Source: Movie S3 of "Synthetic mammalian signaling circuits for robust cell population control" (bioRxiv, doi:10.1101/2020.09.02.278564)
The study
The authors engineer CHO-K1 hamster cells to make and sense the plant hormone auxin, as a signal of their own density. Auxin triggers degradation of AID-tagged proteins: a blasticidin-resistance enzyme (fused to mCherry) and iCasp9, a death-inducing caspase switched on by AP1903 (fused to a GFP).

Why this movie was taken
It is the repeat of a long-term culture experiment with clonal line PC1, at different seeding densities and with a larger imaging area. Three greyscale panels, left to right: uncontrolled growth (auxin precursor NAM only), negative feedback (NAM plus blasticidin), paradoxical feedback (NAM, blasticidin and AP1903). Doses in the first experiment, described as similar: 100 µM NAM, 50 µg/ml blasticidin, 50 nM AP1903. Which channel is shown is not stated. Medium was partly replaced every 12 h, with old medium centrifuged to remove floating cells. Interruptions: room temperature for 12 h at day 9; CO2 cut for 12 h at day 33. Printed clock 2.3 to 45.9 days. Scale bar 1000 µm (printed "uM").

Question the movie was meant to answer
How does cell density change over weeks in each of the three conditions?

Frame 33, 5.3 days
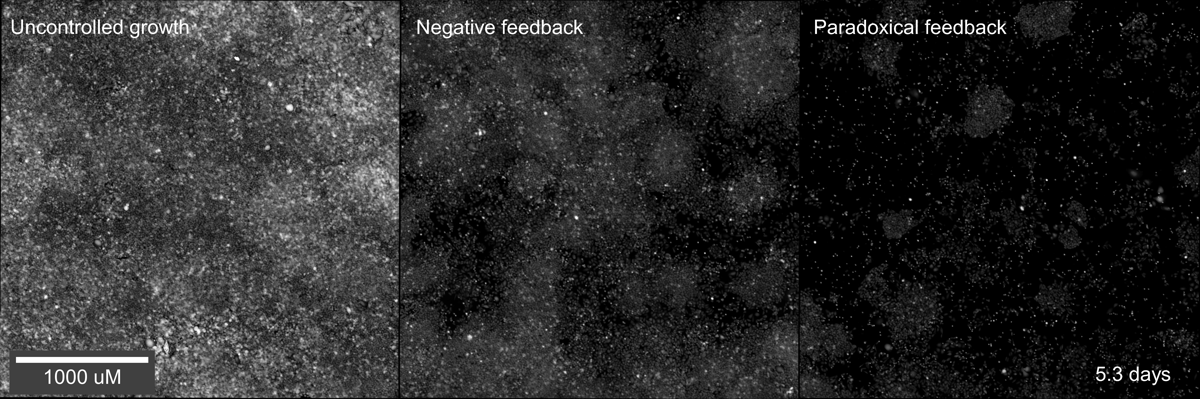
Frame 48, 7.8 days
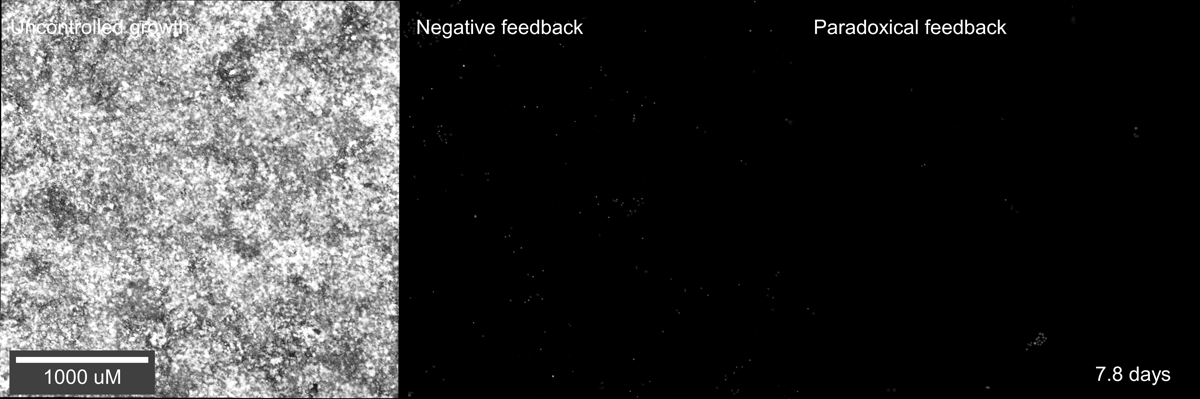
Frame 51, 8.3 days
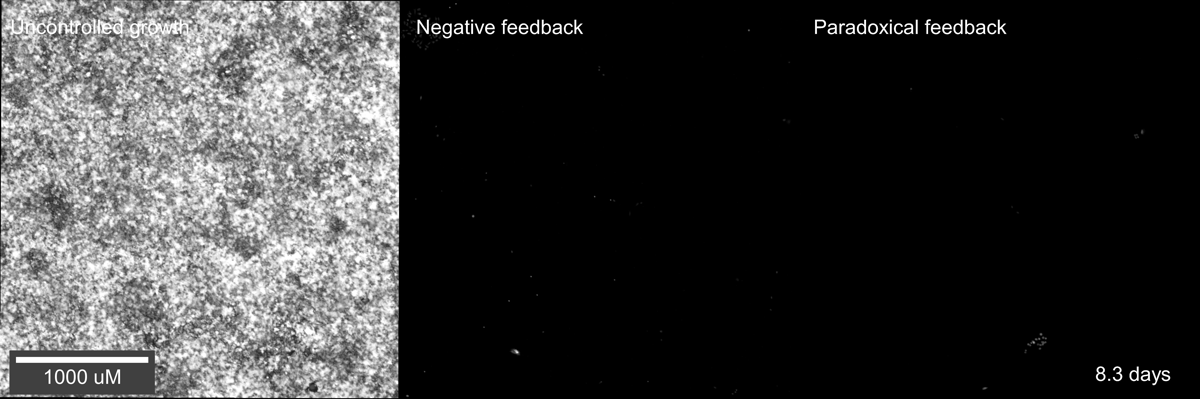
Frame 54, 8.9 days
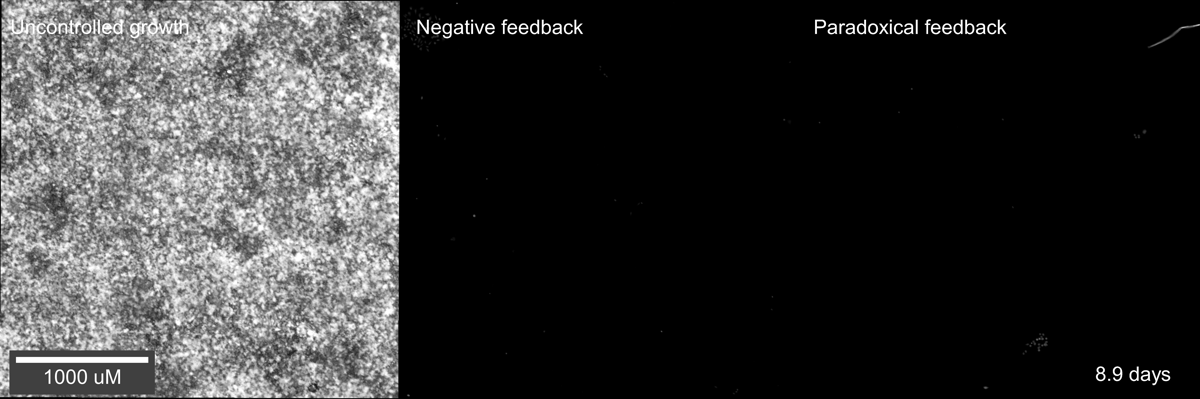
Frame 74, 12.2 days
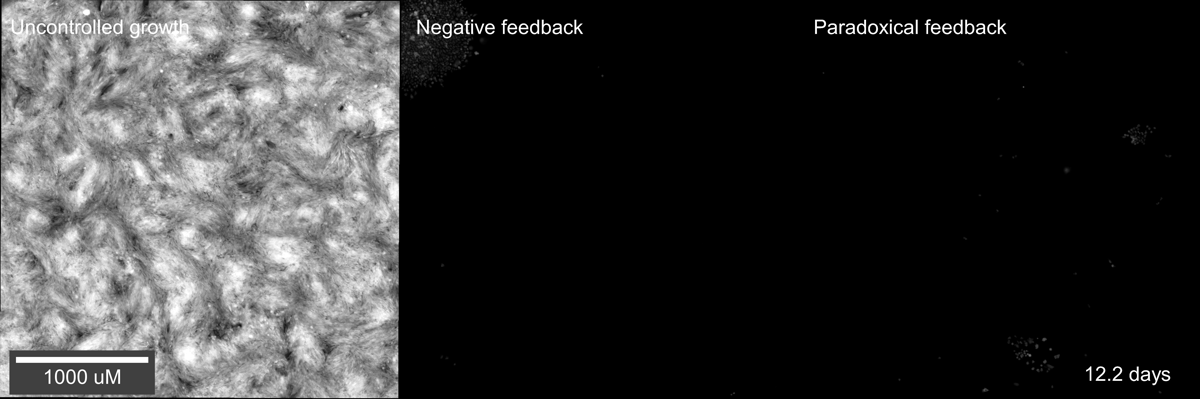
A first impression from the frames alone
The crash does not track visible density: near-extinction from about a quarter cover, then only a mild loss from a much fuller field. Seen: at 4.7-5.3 days the paradoxical field is far emptier than the negative-feedback field (about 28% against 80% cover in my notes). It still declines at the same time or slightly earlier and is almost empty by 7.2 days. At 17-18 days the same culture covers much more ground, yet it thins by only about 40% by 22.2 days. Established: in a well-mixed shared medium, auxin should follow total producer number and its recent history. Inference: a fixed density threshold does not fit. The field may not represent the well, auxin production per cell may have fallen, iCasp9 and blasticidin may have acted together in the first crash, or the regrown population may already be partly resistant, including under the paradoxical circuit.

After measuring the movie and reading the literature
Second crash milder than the first
In one filmed dish, engineered cells that limit their own numbers almost died out from a sparse layer, yet after regrowing to a much fuller layer, seeded largely by cells settling from elsewhere, they lost only about three quarters of their cover; whether the cells themselves had changed by then was not tested.

What would settle the cause was not available: whole-well counts, auxin in the medium, and drug responses of day-18 cells. What follows separates what is seen from what is inferred.

Seen, in one filmed well. A culture that measures its own density through a shared chemical should crash at about the same density each time. Here cover peaked at 0.41 on day 4.8 and fell to 0.001 by day 9.3, while the negative-feedback field peaked at 0.94 and fell about 0.7 day later. The paradoxical culture regrew to 0.89 by day 18.8 and fell to 0.25 by day 22. That is a 72% loss, not 40%; the answer ranges from 42% to 93% with the measure, and the authors' curve gives 73%.

How general is it? Read by eye from the published curves, the first crash was near-complete in 7 of 7 paradoxical wells and the next dip incomplete in 5 of 7, but incomplete from a fuller peak in only 4 of 7, one marginally. Two wells of the first experiment crashed almost fully again. The other movie repeats the incomplete dip but neither the fuller second peak nor the low first peak.

Also seen, and not in the text: re-seeding. Until day 11.65 the field held two small colonies and a few other cells. Scattered cells then appeared in jumps between single frames, reaching 1,070 of 1,316 spots by day 15.5, faster than division allows. The negative-feedback field also gained scattered cells. Growth rates over this rise cannot be trusted.

Inferred. The early crash fits the paper's own finding that blasticidin and the death switch act together: at 10 uM auxin either drug alone leaves about 90% cover, both leave about 9%. Uneven density across the well could contribute. The milder second dip suggests altered or mixed sensitivity, at about 50%: unchanged cells restarting from near zero should repeat the first cycle, and lines from the end of the other long experiment had altered auxin response. Against this, the in-place survivor colonies grew slowly, two other wells crashed again, and my approximate model, in which later peaks never exceed the first, also fails to give the near-extinction. The patchy second thinning was judged by eye.

The curves are published, synergy is reported, and the authors say cells changed by the end. Selection by repeated iCasp9 induction is known. What remains is the comparison of the two crashes and the re-seeding: a new case of a known kind.

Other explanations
(a) Damped delayed feedback in unchanged cells (the authors attribute oscillation to delay). Against: higher second peak after near-extinction, not produced by the rebuild, which is a weak test because it also misses the first crash. For: S2 and some 6B wells have no fuller second peak. About 17%.
(b) Field not representative: 3 x 3 mm is about 5% of a 24-well (the legend's 0.5% looks too small; inference), and arrivals show uneven density. Could explain much of the 0.41 v 0.94 gap; about 35% as a contributor, 12% as the whole account. Untested without whole-well counts.
(c) Lower auxin output per regrown cell (iaaH is on the same transcript). Untested; about 12%, not separable here from lost sensitivity.
(d) Immigration masking death during d 19-22: arrivals shown on d 12-15 only; later arrival not measured. About 15% as a contributor.
(e) Display or threshold artefact: direction holds at three thresholds, mean grey and the authors' classifier; size of the second loss does depend on the measure (42-93%).
(f) Day-9 room-temperature event: after the first crash; an incomplete second dip also occurs in 2 of 4 wells of Fig 6B, where no interruption is reported. Unlikely.

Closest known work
Nearest: the source preprint (10.1101/2020.09.02.278564), opened; it plots the same curves, reports synergy and endpoint change in auxin response. Left as new: only the comparison of the two crashes and the re-seeding seen in the pixels. PMC8748834 (iCasp9 variability, 2022), passages opened: repeated inducer rounds select low-iCasp9 cells, killing falls 65% to 48% to 12.3%; same in that survivors of one round are killed less in the next, differs in having no auxin, blasticidin or density feedback. PMC5488663 (Karin and Alon 2017), passages opened: theory of biphasic control with an unstable point; no evolving culture. PMC8413372 and PMC2912849 (bacterial population-control and suicide circuits), abstracts only, not opened. The peer-reviewed version of the source was not found in three searches.

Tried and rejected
Growth-rate evidence for AP1903 resistance: paradoxical coverage rose 0.57/d before the first crash and 0.84-0.94/d after, but arriving cells inflate the second rise; by spot counts in a check the two in-place colonies grew only about 0.5 and 0.2/d (d 8.8-12.5), which goes against resistance in those colonies. Spot count as a cell count at the peak: rejected, saturates with crowding. Model rebuild: the iCasp9 constant is not recoverable from Table S2 alone, so two constants were set from fixed points read off Fig S4C; it gives extinction from N0 = 0.01 and no near-extinction from 0.04 or 0.12, so it cannot decide between rivals. Not run: arrivals and losses during d 19-22. Not testable here: cross-well transfer as the source of new cells. My first version counted fuller second peaks in 6B as 1 of 4; re-read from a check it is 2 of 4, both marginal.

